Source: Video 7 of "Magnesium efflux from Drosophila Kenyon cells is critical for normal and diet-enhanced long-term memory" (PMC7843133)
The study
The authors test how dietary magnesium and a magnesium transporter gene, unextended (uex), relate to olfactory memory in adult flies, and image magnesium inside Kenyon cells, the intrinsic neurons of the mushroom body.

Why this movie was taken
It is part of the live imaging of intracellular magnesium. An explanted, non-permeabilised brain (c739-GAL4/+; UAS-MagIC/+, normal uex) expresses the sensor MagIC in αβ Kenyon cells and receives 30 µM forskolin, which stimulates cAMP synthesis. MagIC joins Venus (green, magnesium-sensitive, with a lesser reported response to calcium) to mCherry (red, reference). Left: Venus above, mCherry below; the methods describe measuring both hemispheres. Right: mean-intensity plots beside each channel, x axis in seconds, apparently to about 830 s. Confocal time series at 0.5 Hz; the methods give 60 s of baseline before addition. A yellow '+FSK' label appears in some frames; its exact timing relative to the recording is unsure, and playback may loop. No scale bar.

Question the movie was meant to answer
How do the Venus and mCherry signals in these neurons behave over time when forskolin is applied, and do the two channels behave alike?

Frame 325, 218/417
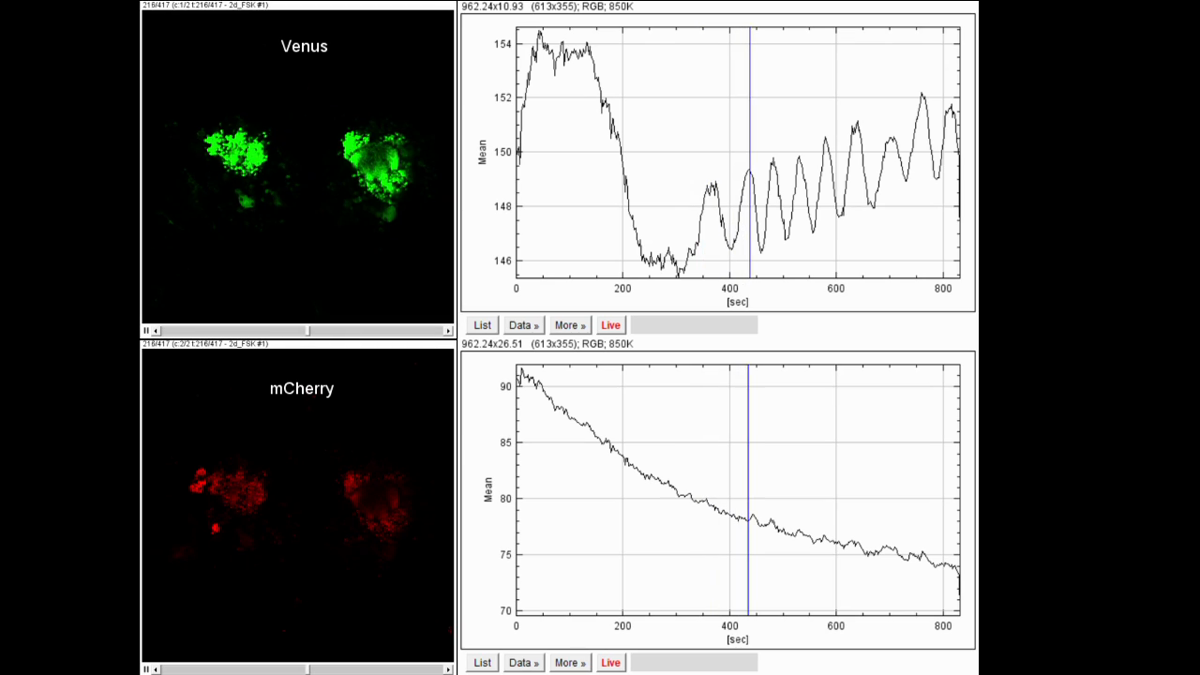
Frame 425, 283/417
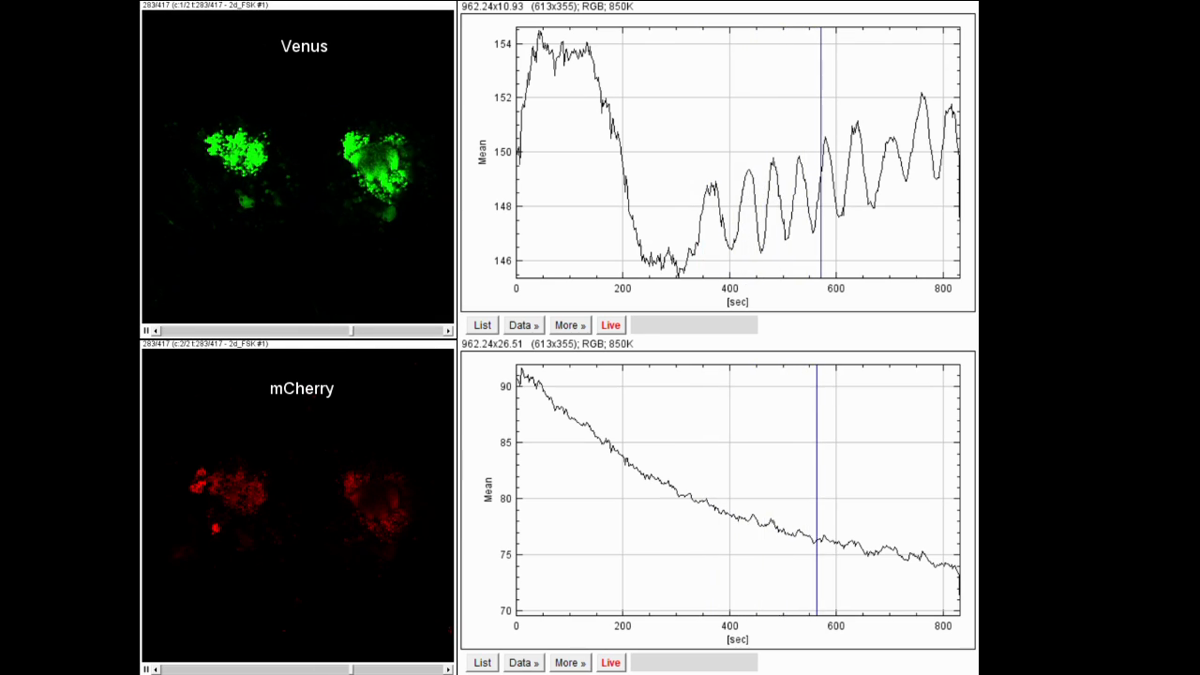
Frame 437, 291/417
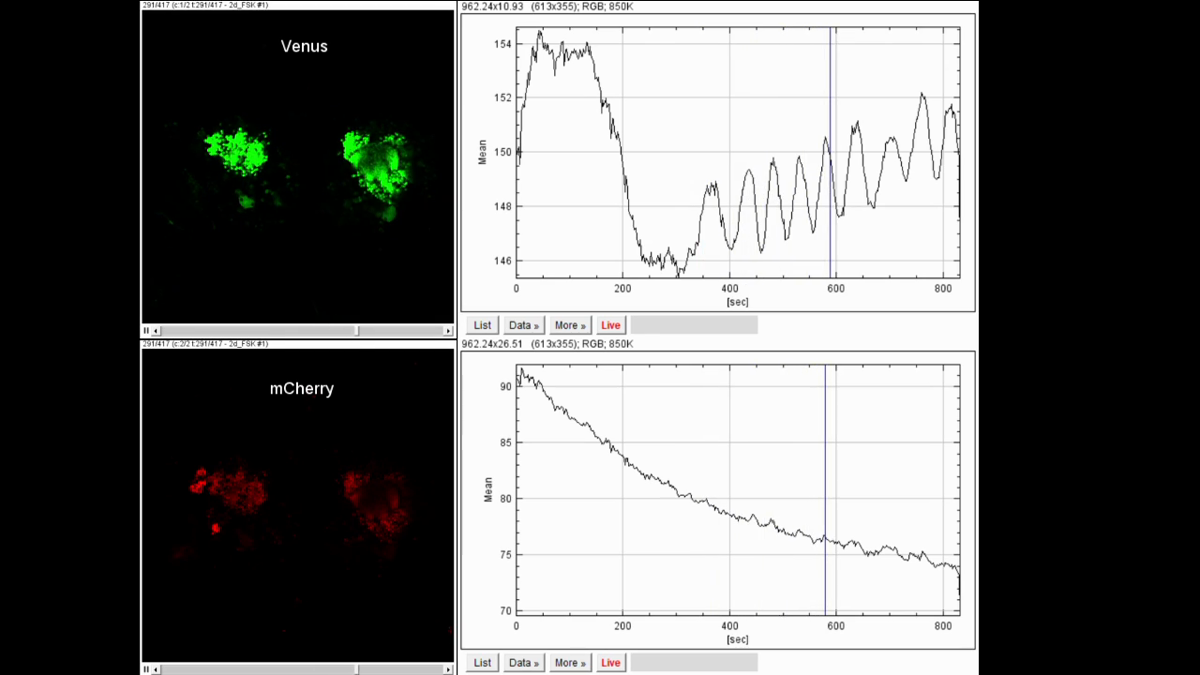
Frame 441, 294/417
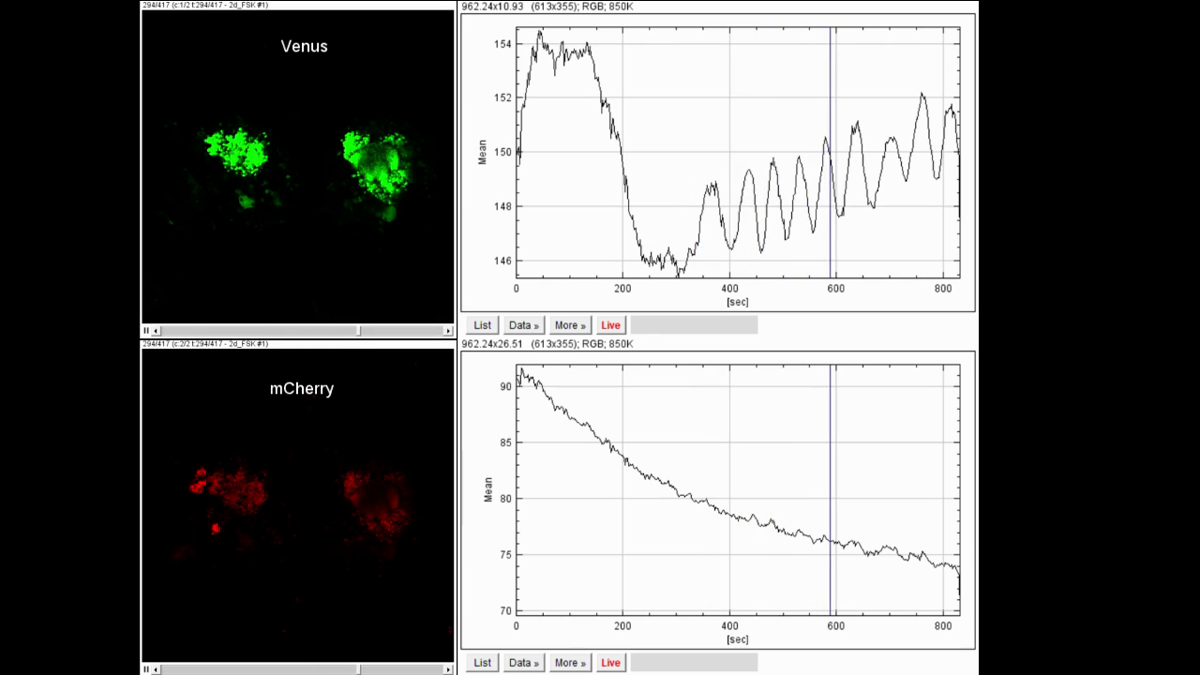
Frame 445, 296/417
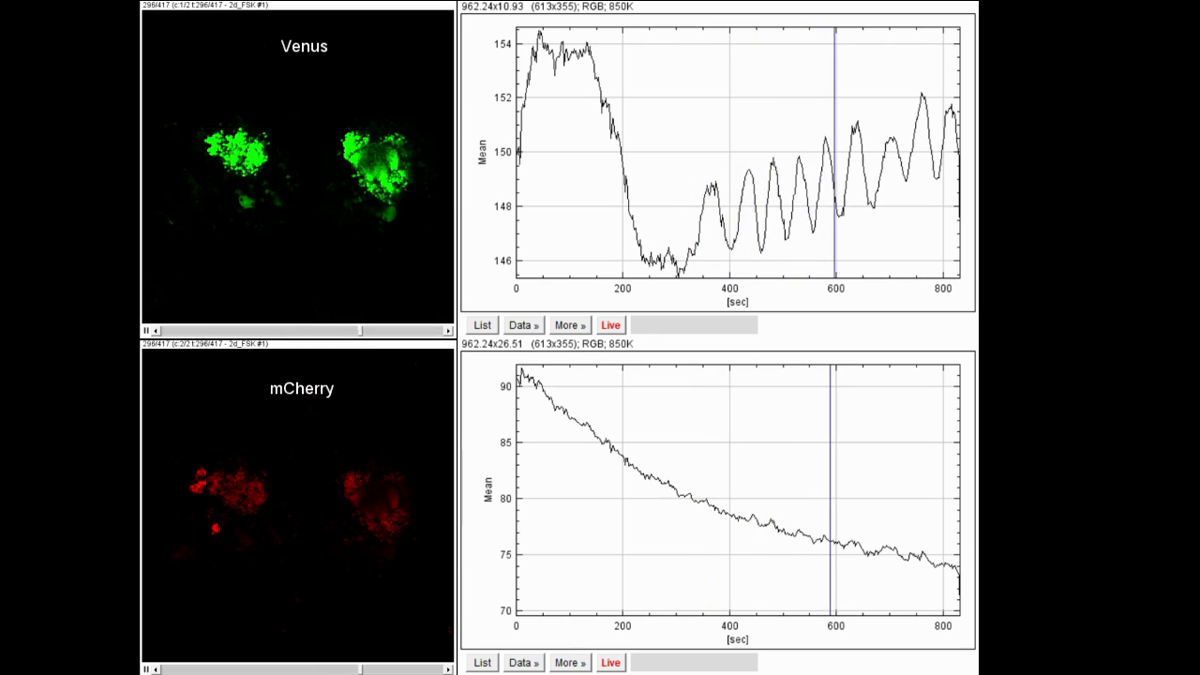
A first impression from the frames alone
Sustained minute-scale Venus oscillation that mCherry only weakly shares. Seen: after a low floor, mean Venus makes nine peaks between about 370 and 815 s, roughly 45-65 s apart with about a 2% swing, still running at the end. mCherry mainly fades, with ripples a quarter to half as large in proportion. Earlier regional measurements found both clusters brightening together, without a matching sideways shift. Inference: cytosolic free magnesium may cycle between entry or release and extrusion or rebuffering, through delayed feedback perhaps tuned by cAMP/PKA and involving UEX. Calcium, pH, focus change, or faster instrument or tissue motion aliased by 0.5 Hz sampling remain possible. A slow ionic rhythm in memory neurons, if real, would suggest that magnesium is dynamically regulated rather than a fixed background. Forskolin is not shown to cause it here.

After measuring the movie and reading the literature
Once-a-minute magnesium-sensor rhythm, already reported by the paper
In one isolated fly brain, a magnesium sensor in memory neurons brightens and dims by about 2% roughly once a minute; the rhythm is real in the movie but is the paper's own published result, and the only detail we did not find there is that the reference dye ripples faintly in step with it.

The cause of this rhythm cannot be tested in the movie: there is no z-correction, pH sensor, insensitive Venus fusion or matched control recording. What can be tested is whether the rhythm is there, and it is. In this one brain, the magnesium-sensitive half of MagIC falls to a trough near 304 s and then cycles every 46–68 s until the recording ends, with falls of 1.4–2.0% in 7 of 8 measured cycles and a spectral peak at 52.5 s. Both hemispheres move together without measurable lag, and 22 of 22 unsaturated blocks follow. The tissue does not slide sideways by more than about a hundredth of a pixel with it.

Some measurements go against a purely ionic reading. The mCherry reference is brighter at the Venus peak than at the next trough in 8 of 8 cycles, and its sharpness falls as Venus rises in 2 of 2 hemispheres. One cycle, at 700 s, almost disappears when Venus is divided by mCherry. A small focus change or some crosstalk therefore probably rides on the rhythm. It does not look like the whole story: the ratio still cycles at 52.5 s with about three quarters of the amplitude, and removing the sharpness term leaves about nine tenths of it.

The paper supplies the biology. Wild-type brains have more power near 0.015 Hz than uex mutants after forskolin (n=15 and 14) and after saline (n=14 each), and GCaMP showed no clear oscillation. This supports a magnesium rhythm that needs the UEX transporter. It does not support the first reader's idea of cAMP tuning, since saline evokes the rhythm too and forskolin did not alter UEX efflux in HEK cells. Two gaps remain: the text has no match for pH terms, and the GCaMP axis is too coarse to exclude a 2% ripple by eye (inference). Videos 5 and 6 are permeabilised brains and cannot serve as controls.

None of the main finding is new. Video 7 is titled as a slow oscillation of intracellular magnesium, Figure 8 plots and quantifies it, and the Discussion describes a cycle of about one minute that depends on UEX. The nearest other paper opened reports a daily CNNM-linked magnesium rhythm in an alga. What is left is a technical caution from one recording, so interest is low.

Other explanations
1) Small axial (focus or tissue) movement. For: in-phase mCherry ripple in 8 of 8 cycles and sharpness dips in 2 of 2 hemispheres. Against it as the whole cause: the ratio keeps about 74% of rms and removing sharpness leaves 89–92% of Venus amplitude. As a contributor about 60%; as the main cause about 12%.

2) Venus bleed into the mCherry channel, as the source of the mCherry ripple only. Against: the mCherry coefficient is 0.10±0.03 on the slow Venus wave but 0.30±0.02 on the fast rhythm (dependent on the bleaching model), and mCherry stays nearly flat in Video 5 while Venus rises over 50%. For: unequal channel brightness between movies makes that comparison imperfect. About 30%.

3) pH acting on Venus, or an ATP/metabolic rhythm altering pH or free Mg: untested; the paper's text has no match for pH terms, and a uex effect could be indirect. About 20% as main cause.

4) Calcium: little MagIC response to added Ca and no clear GCaMP oscillation, but the GCaMP traces are drawn from -0.5 to 3.0 ΔF/F, where a 2% ripple would be hard to see (inference). About 8%.

5) 488 nm laser or temperature fluctuation: would give zero-lag bilateral change, but should not start only after about 340 s, nor vary threefold between blocks, nor depend on genotype. About 5%.

6) Aliasing of faster motion at 0.5 Hz: cannot be tested here. About 5%.

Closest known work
PMC7843133 (source; opened): the same finding from the same movie. What is left: the faint in-phase mCherry ripple and the sharpness dips, a technical caveat.

PMC9916543 (opened by passages): CNNM homologues and circadian Mg rhythms in the alga Ostreococcus; shares a CNNM-linked Mg rhythm, differs in period (daily) and organism.

Not opened, listing only: PMC3156752, cytosolic and mitochondrial Mg probes, no minute-scale neuronal rhythm in the listing; PMC3419163, a luciferase–Venus sensor that responds to pH and not Mg, a different construct and only a lead.

Rosay et al. 2001, known only as cited in the source: 0.004 Hz calcium oscillation in ex vivo fly mushroom bodies; different ion and slower.

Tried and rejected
Two first digitisations put gridline spikes into mCherry and gave misleading channel correlations, 0.24 and 0.09; masking gave 0.72.
My first sharpness test, one-sided and against the plot rather than the image (which leads it by about 8 s), seemed inconclusive. Repeated two-sided against each hemisphere's own image signal, it went against a purely ionic reading.
Lateral motion, duplicated frames and display saturation were tested and do not explain the rhythm.
Searches for other minute-scale neuronal Mg rhythms found none; those for calcium, pH and metabolic rhythms gave only leads.

